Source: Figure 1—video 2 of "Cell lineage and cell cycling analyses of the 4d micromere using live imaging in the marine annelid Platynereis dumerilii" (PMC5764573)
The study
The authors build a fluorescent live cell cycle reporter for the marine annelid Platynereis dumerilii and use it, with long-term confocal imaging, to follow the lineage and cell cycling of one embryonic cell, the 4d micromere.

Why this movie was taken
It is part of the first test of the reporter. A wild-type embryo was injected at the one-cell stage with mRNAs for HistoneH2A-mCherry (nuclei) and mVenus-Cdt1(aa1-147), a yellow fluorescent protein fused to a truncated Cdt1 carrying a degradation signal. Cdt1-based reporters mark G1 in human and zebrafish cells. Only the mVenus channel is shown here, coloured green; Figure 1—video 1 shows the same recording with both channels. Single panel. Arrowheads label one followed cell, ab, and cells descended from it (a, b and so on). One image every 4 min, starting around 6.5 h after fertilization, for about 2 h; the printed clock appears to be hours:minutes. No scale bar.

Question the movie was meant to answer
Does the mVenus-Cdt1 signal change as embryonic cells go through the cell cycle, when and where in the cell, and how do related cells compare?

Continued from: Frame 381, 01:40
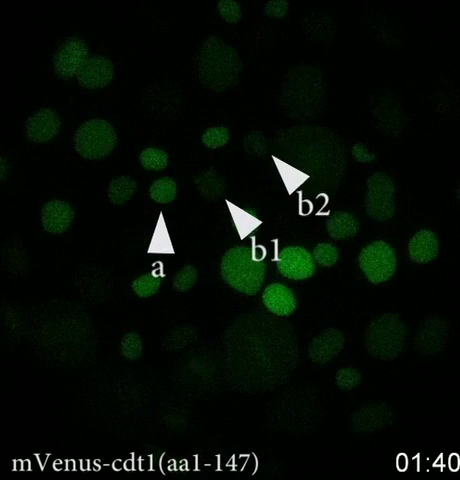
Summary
Cells in this embryo receive mVenus-Cdt1 mRNA, and the protein's level and location follow each cell's unsynchronised cycle. At mitotic entry the nuclear reporter disperses through the cell, probably because the envelope breaks down. It returns to chromatin in the daughters within minutes, too fast for new synthesis to be the main cause. In most large daughters it then falls steeply within about 8 minutes, probably through destruction as S phase begins, helped by nuclear swelling, and later it slowly rebuilds.

Cell ab shows the sequence: its nucleus brightens about sixfold from 00:00 to 00:32, the reporter disperses by 00:36, the cell divides unequally at 00:40, and both daughters hold reporter by 00:44. The larger daughter, b, loses most of it by 00:52 (about sevenfold, while its nuclear profile grows only 1.7-fold), recovers faintly by 01:08, enters mitosis by 01:28 and gives b1 and b2 by 01:36; they recapture a faint signal by 01:40. The smaller daughter, a, stays labelled and undivided to the end.

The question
The movie answers clearly that the signal changes with the cell cycle: it is nuclear in interphase, dispersed in mitosis, and back on chromatin at mitotic exit (00:32–00:44). Related cells can differ. Cell b loses reporter by 00:52 and divides by 01:36, while a does neither by 01:40. Several unequal pairs repeat the difference in reporter loss (01:16, 01:40), but size is not a rule: one small sister faded before its large one (00:04–00:16), another unequal pair faded together (01:20–01:28), and one large daughter kept its reporter for at least 8 minutes (01:32–01:40).

It answers only partly which phase the signal marks. Loss soon after division fits S-phase entry, but no replication marker is shown. Because reporter rises again before some divisions, brightness alone does not identify G1. Focus, mRNA inheritance and a dimming of the whole field late in the recording remain confounders.

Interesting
1. Reporter rebuilds before mitosis, strongly in ab, weakly in b. In vertebrate cells, Cdt1 fragments with a PCNA-binding degron are destroyed only in S phase and return in G2 (PMC11564245), whereas fragments targeted by SCF-Skp2, which acts in S and G2, mark G1 (PMC13705591). The first may dominate here. Confidence: moderate. Test: image a PCNA reporter alongside, and mutate any PCNA-binding degron.

2. A small group of bright nuclei beside ab's original position, one large and several small, never loses its signal or divides. The large nucleus doubles in brightness over the first hour, and its later decline is shared by other bright nuclei. These cells could be paused in G1 or leaving the cycle, or could destroy the reporter poorly. In a companion recording, prototroch cells retain mVenus as they become multiciliated, so they are one candidate; identity is not shown here. Persistence is clear; the cause is uncertain. Test: EdU pulses and longer lineage tracing.

3. Reporter concentrates on irregular, lobed chromatin while cytoplasm still holds a faint halo. This suggests chromatin binding before import is complete, or import into separate chromosome-containing vesicles. Confidence: moderate for the timing, low for the mechanism. Test: compare NLS-mVenus with a nuclear-envelope marker, and photobleach early daughter nuclei.

